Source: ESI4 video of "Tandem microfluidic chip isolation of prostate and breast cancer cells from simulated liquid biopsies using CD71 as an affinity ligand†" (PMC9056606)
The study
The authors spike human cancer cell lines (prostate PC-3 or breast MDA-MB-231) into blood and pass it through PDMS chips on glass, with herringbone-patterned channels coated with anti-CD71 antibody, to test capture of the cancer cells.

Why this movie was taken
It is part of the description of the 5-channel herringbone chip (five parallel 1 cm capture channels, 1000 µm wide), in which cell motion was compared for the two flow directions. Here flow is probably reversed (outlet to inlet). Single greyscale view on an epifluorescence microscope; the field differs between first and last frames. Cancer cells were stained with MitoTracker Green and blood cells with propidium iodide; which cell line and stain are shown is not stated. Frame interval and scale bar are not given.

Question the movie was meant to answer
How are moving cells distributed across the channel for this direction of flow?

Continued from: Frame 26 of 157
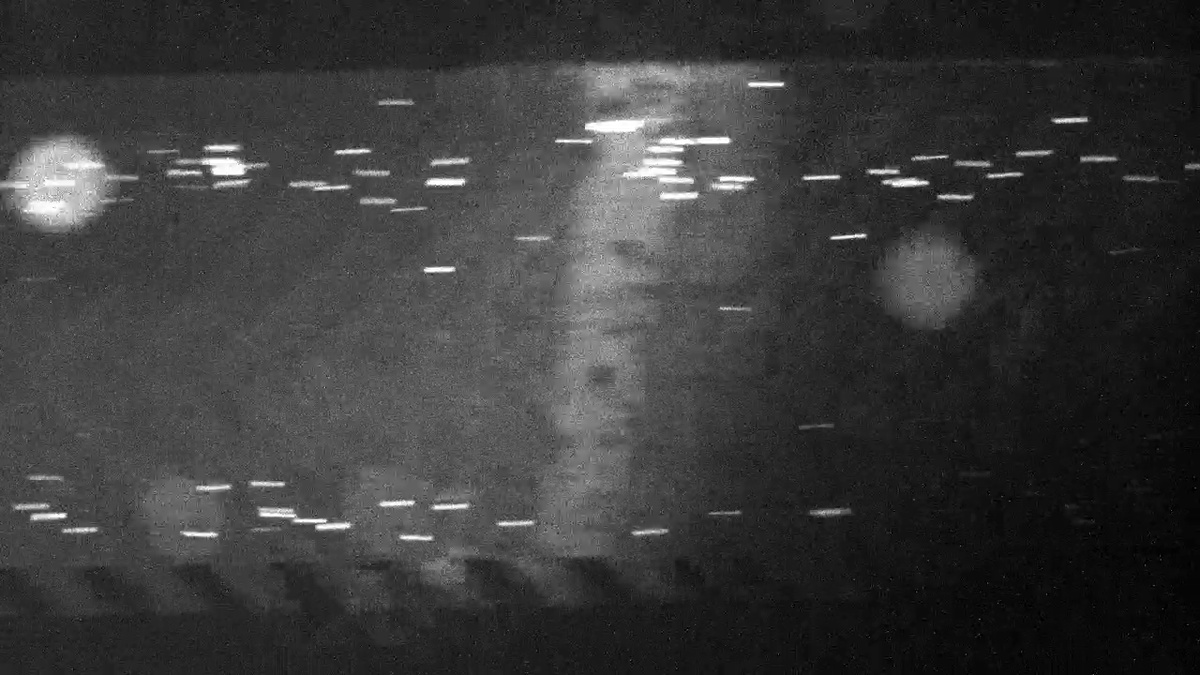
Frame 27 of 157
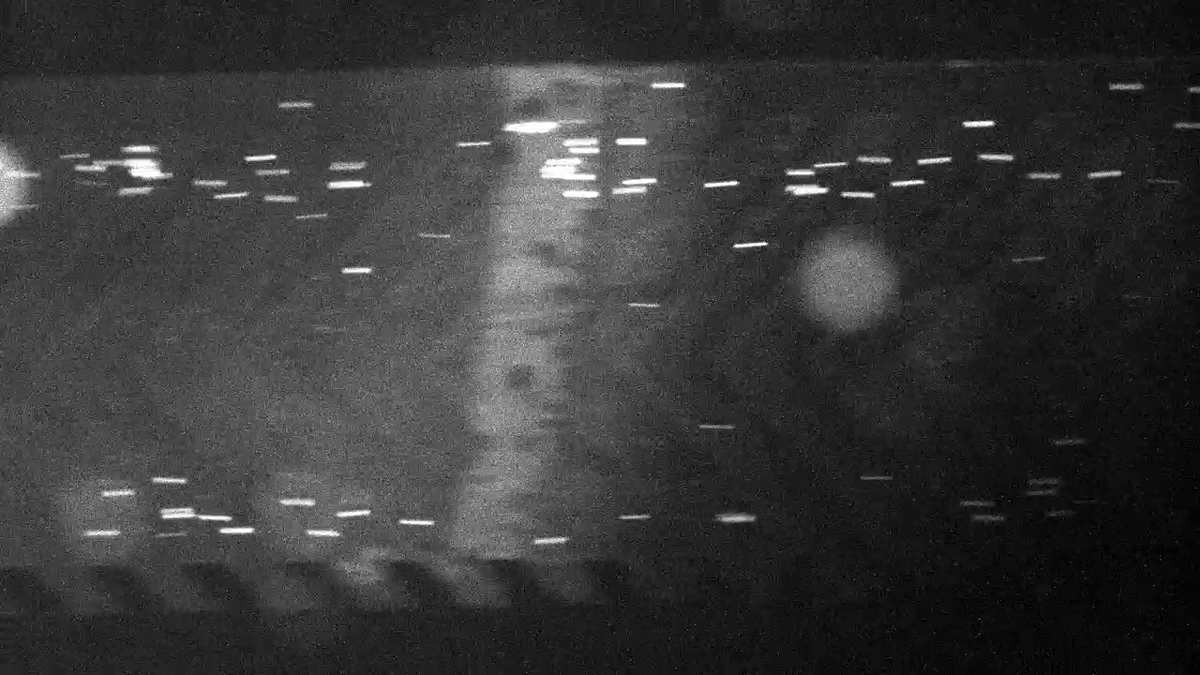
The flow is peeling loose cells away from held ones, so close packing in the disc-side band does not mean the cells share an anchor. Beside the bright clump, the three held neighbours keep their places on the grooves again, while the loose cell among them slips farther downstream and opens a gap. Farther upstream, another cell stays put as those next to it advance. It has kept the same place relative to the clump since about frame 23, so it was already held rather than newly caught.

The cluster and lone inner cell remain fixed. Among inner disc-side cells, one drifts steeply toward the midline while another farther downstream edges toward its wall at a similar forward speed, so speed alone does not predict sideways direction; groove position probably matters along with depth. In the opposite band, one cell near the wall drifts outward and another inward, with none clearly held.

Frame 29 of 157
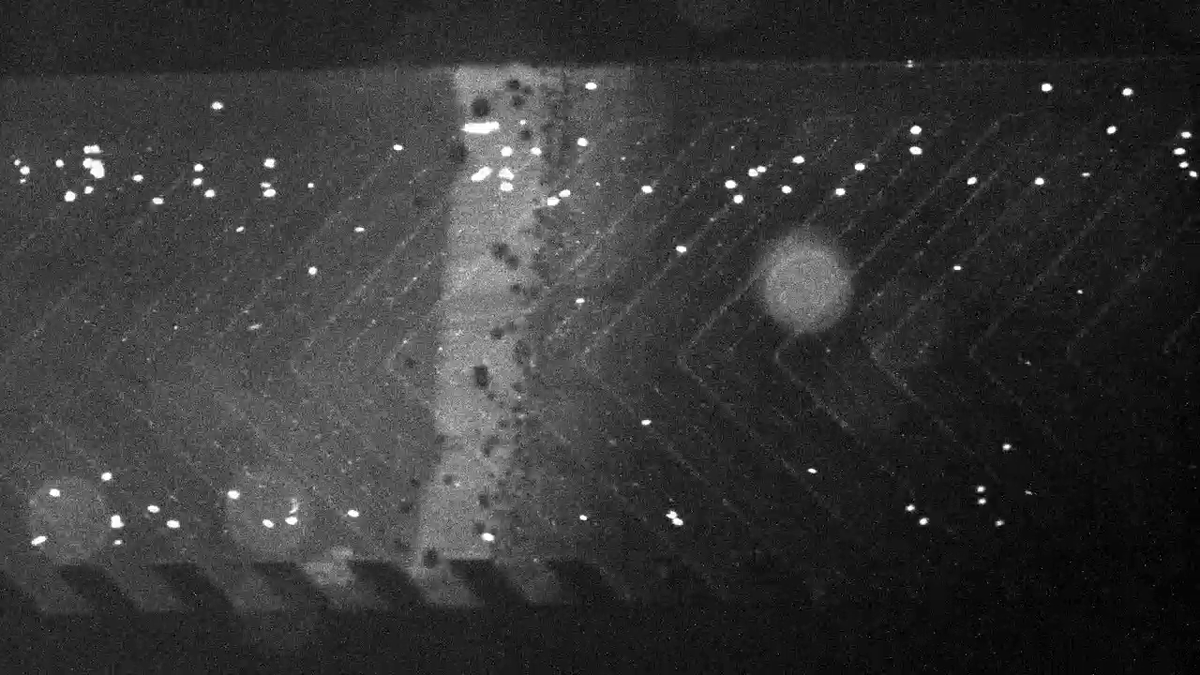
The flow carries loose cells past held ones on the disc side, and this interval separates the two more cleanly because the field has almost stopped shifting. The cells now appear compact, confirming that most of their streaking came from field motion; they still advance about a fifth to a third of a groove spacing. The compact cluster, lone inner cell and bright clump nearly keep their places. Three cells beside the clump also hold while another slips between them, drifting toward the midline.

The held cell farther upstream stays put too: its neighbours advance and one comes almost alongside. In the opposite band, moving cells travel more slowly than many disc-side ones, and a dim cell barely advances. It could be held or rolling near a surface, so frame 27's absence of held cells there is less certain.

Side by side, a disc-side pair drifts together toward the midline, which suggests they share a depth. Both bands persist, and CD71 binding remains unproven.

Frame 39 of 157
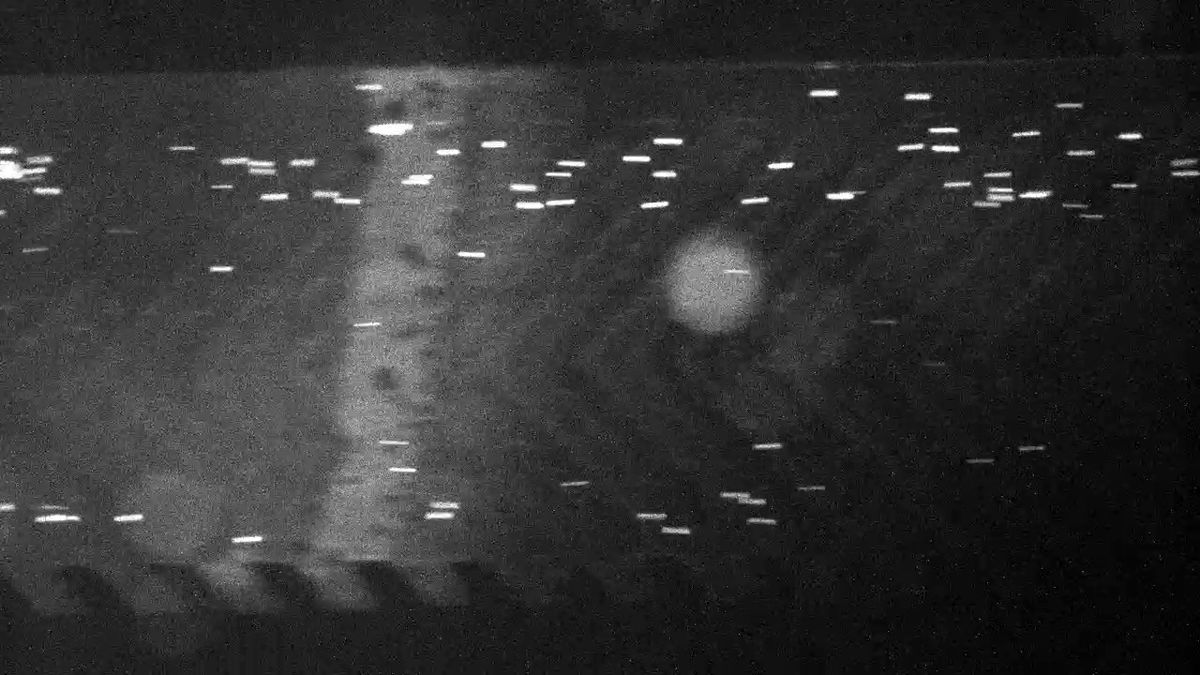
The groove pattern is steering cells back and forth as they pass: over an advance of roughly one groove spacing, several followed cells drift one way, then return close to their starting distance from the wall. A disc-side pair and a cell upstream of it swing toward the side wall and then back toward the midline; the cell slipping between the bright clump's neighbours, and an inner cell on the opposite side, also reverse. This periodic sway fits transverse flow changing direction between grooves and ridges. I therefore correct my earlier reading of opposite drifts: many may reflect where a cell sits over a groove, not separate circulations at different depths. Little net crossing per groove helps explain the persistent bands.

The compact cluster, bright clump, its three held neighbours and the lone inner cell stay fixed even after the field shifts, so none of them is newly caught. The anchor, CD71 or otherwise, remains unseen.

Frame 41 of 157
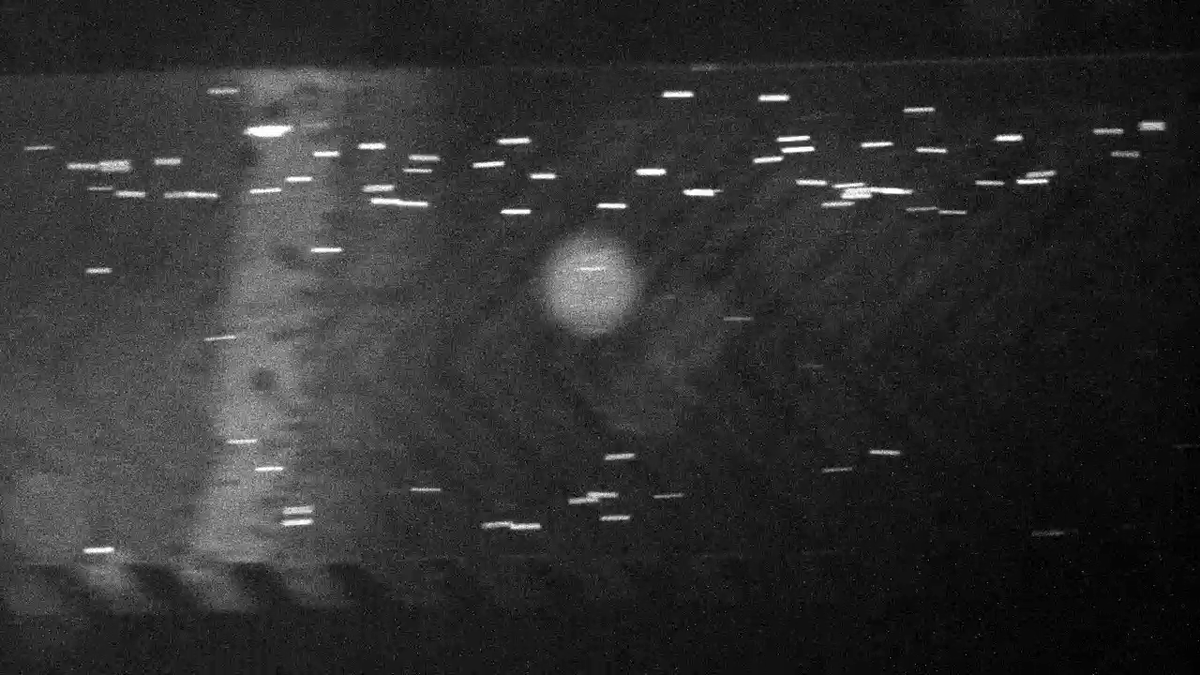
The flow is still shuffling neighbouring cells within a band without dispersing the band. On the far side from the bright clump, two adjacent cells advance about equally but exchange places across the channel: the leading, inner one drifts toward the wall while the one behind drifts toward the midline. Another pair there converges until level. Each pair sits only a fraction of a groove spacing apart, so groove position alone seems a strained explanation; different depths probably matter too, and frame 39 leaned too far toward groove position.

Over the chevron tips, one cell slides obliquely toward the opposite band, so the sparse midline can be crossed, although others near it move the other way.

The bright clump, its held neighbours and the lone inner cell keep their places on the grooves, as does a disc-side cell farther upstream. A faint cell just beyond the midline also barely moves. It may be held or travelling very slowly near a surface; if held, retention is not confined to one side. No new arrest is clear.

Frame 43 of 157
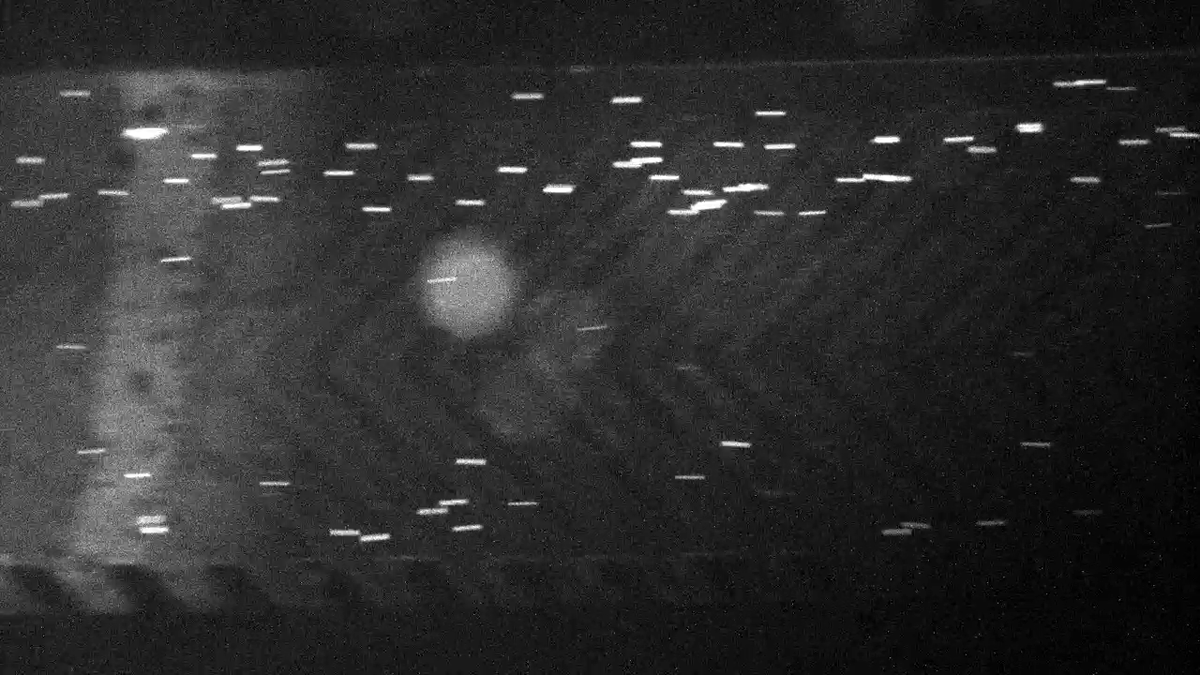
The flow is coupling sideways drift to forward speed. On the disc side, most of the slower cells advance about two-thirds as far as their neighbours and edge toward the side wall, while several faster ones drift toward the midline. This favours circulation at different depths, with slow cells probably nearer the floor or roof, though a few fast cells also move wallward. It tempers frame 27's claim that speed does not predict direction.

The few cells crossing the sparse zone all drift toward the opposite band, so midline crossing is slow but real here.

The faint cell just beyond the midline keeps its place on the grooves again, strengthening the case for retention there. The bright clump, its held neighbours, the lone inner cell and two upstream disc-side cells also stay fixed. In the opposite band, one cell advances only about a quarter as far as its neighbours; it may be rolling or travelling very near a surface. I see no clear new arrest.

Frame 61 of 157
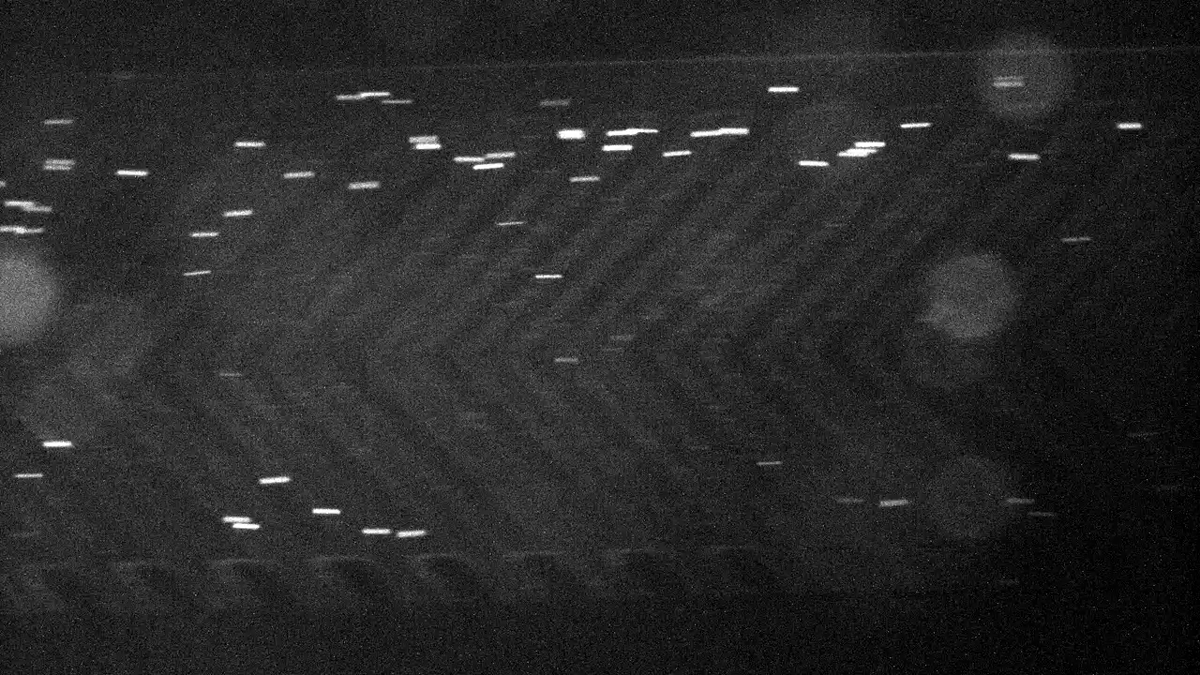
The flow carries cells over about two and a half groove spacings without breaking up their side bands. A trio close to the disc-side wall keeps its formation and nearly the same distance from the wall throughout, without being caught, so staying near a side wall does not by itself produce capture. A midline cell passing the disc dips toward the chevron tips and returns within about one groove spacing, again fitting groove-driven sway.

The bright clump stays fixed, and beside the disc another cell holds its place while a neighbour slips past. I see no clear new arrest. The faint object beyond the midline and a second one farther upstream also stay put. Both are small and lie near the chevron tips, and similar fine specks line the groove edges, so they may be lodged fragments; my earlier inference of cell retention there is less secure.

Farther upstream the cells already run in two bands, denser on the disc side, so the sorting or uneven delivery began before this stretch.

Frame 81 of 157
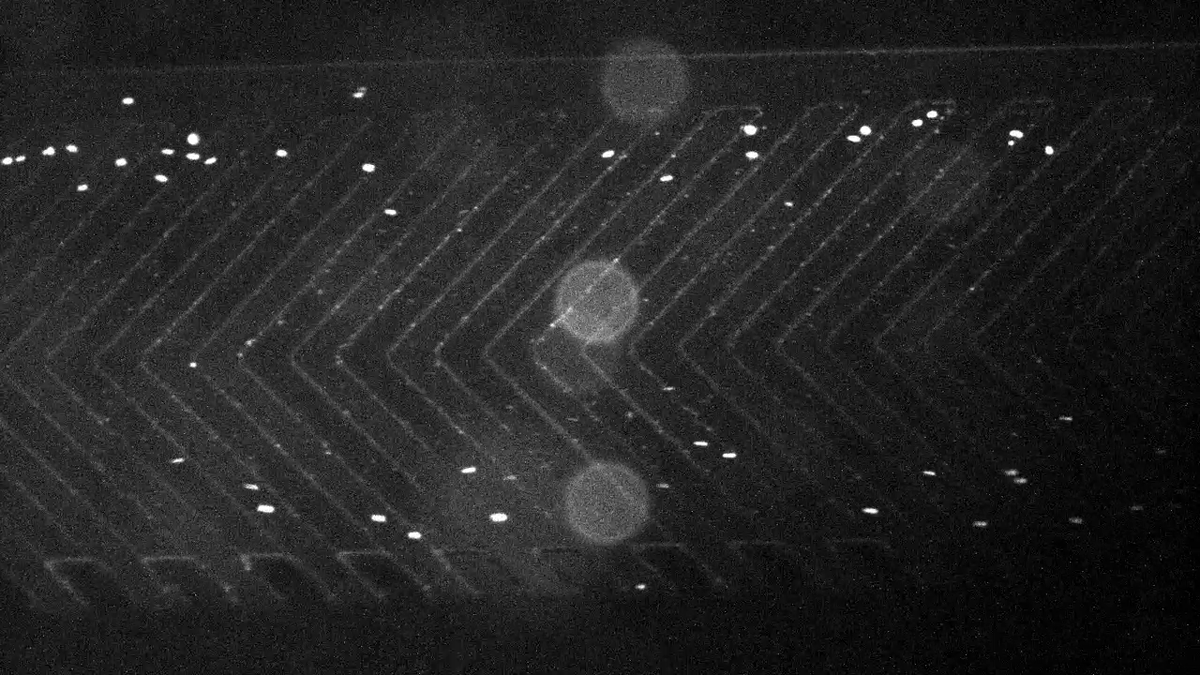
The chip holds a small set of cells in place while the stream carries the rest past, and a field that is nearly still by the end makes this clearer. The bright clump and a disc-side cell upstream keep their places on the grooves throughout. Three more cells, newly in view farther upstream, also hold still. Several of these sit near the side-wall ends of the grooves, where slow flow or lodging could help retention alongside CD71 binding. They were already in place when I could first follow them, so I see no arrest happening.

In the opposite half, a small object stays put close to the side wall. The midline object also persists beside a groove edge, now compact and brighter than most nearby specks, but either could be a fragment.

Two opposite-band cells show shear: the inner one overtakes its neighbour, advancing about a third farther while drifting wallward, probably at a faster depth. Loose cells cover roughly one to two groove repeats once the field settles, and both bands persist, the disc-side one tighter and denser.

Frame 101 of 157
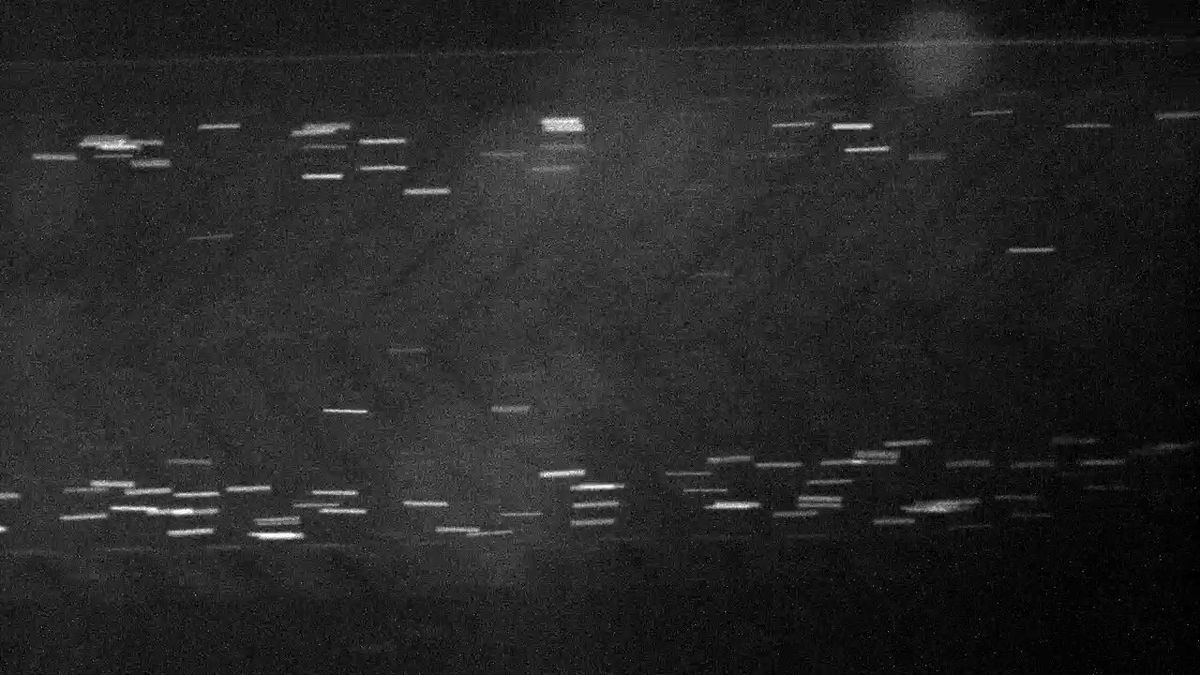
The opposite-side band now carries more cells than the clump-side band, reversing the imbalance in frames 61 and 81, so a denser clump-side band is not a fixed result of the groove pattern. The view has moved upstream as time passed, so a fresh batch of cells, uneven delivery or slow midline crossing could each explain the change. Two bands persist around a sparse middle, with only a few cells between them.

The crowding reflects traffic rather than capture. While the field is briefly still, the larger opposite-band cells I can follow all advance toward the junction, by about half to nearly one groove spacing, some drifting wallward and others inward. On the clump side, several cells keep their places as others slip past, including a bright pair or clump newly in view upstream. More cells passing therefore does not guarantee retention; local adhesion, depth or groove lodging may matter. At the end, similar streaks in both bands mostly reflect field motion, and I see no clear new arrest.

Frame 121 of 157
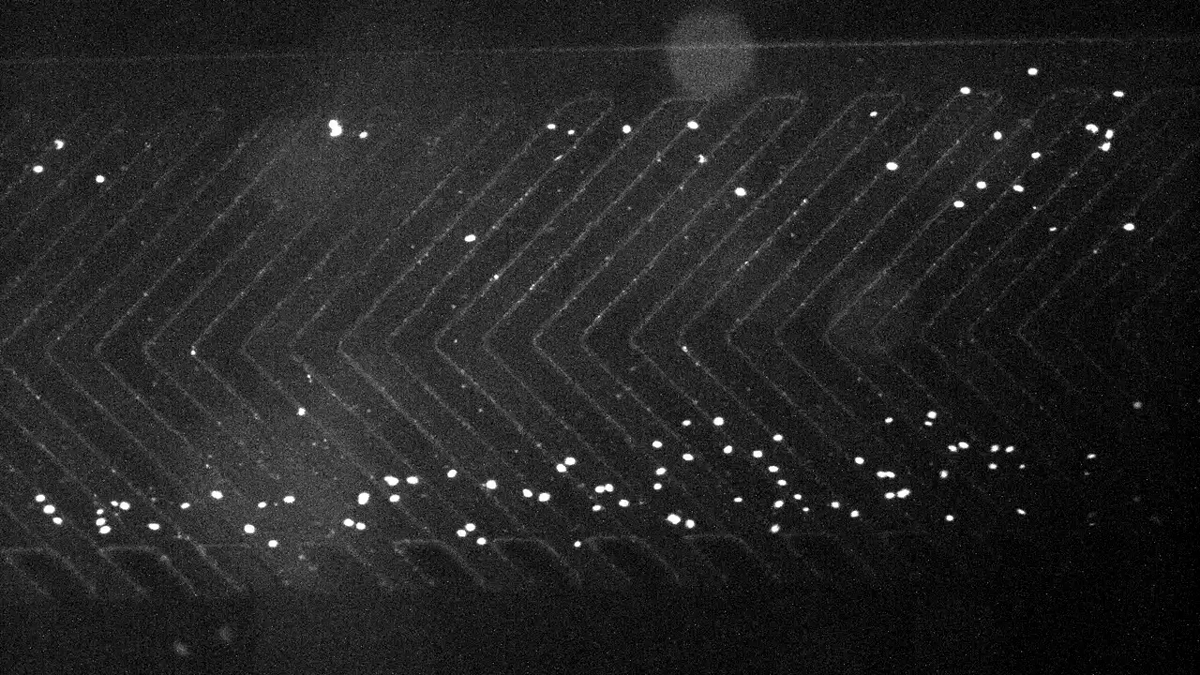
The flow is steering inner cells in step with the grooves. With the field now still, one well inside the clump-side band crosses about three groove repeats, swaying slightly toward the midline and back at matching points on the pattern, with no net crossing. A slower inner cell upstream drifts steadily wallward, so sway and net drift coexist, probably at different depths. A cell in the groove-free margin by the wall travels almost straight, which supports groove-driven steering.

In the opposite half, an inner cell drifts wallward over roughly two repeats, and the band is broader upstream and closer to the wall downstream. That band's upstream end is thinning as its cells pass, so uneven delivery probably explains the crowding in frame 101.

The bright clump-side pair and a cluster upstream stay fixed as cells slip past. A lone, compact object inside the opposite band also holds throughout, making retention there more plausible, though it may be a fragment. A small cell closes on the pair, but arrest is not established.

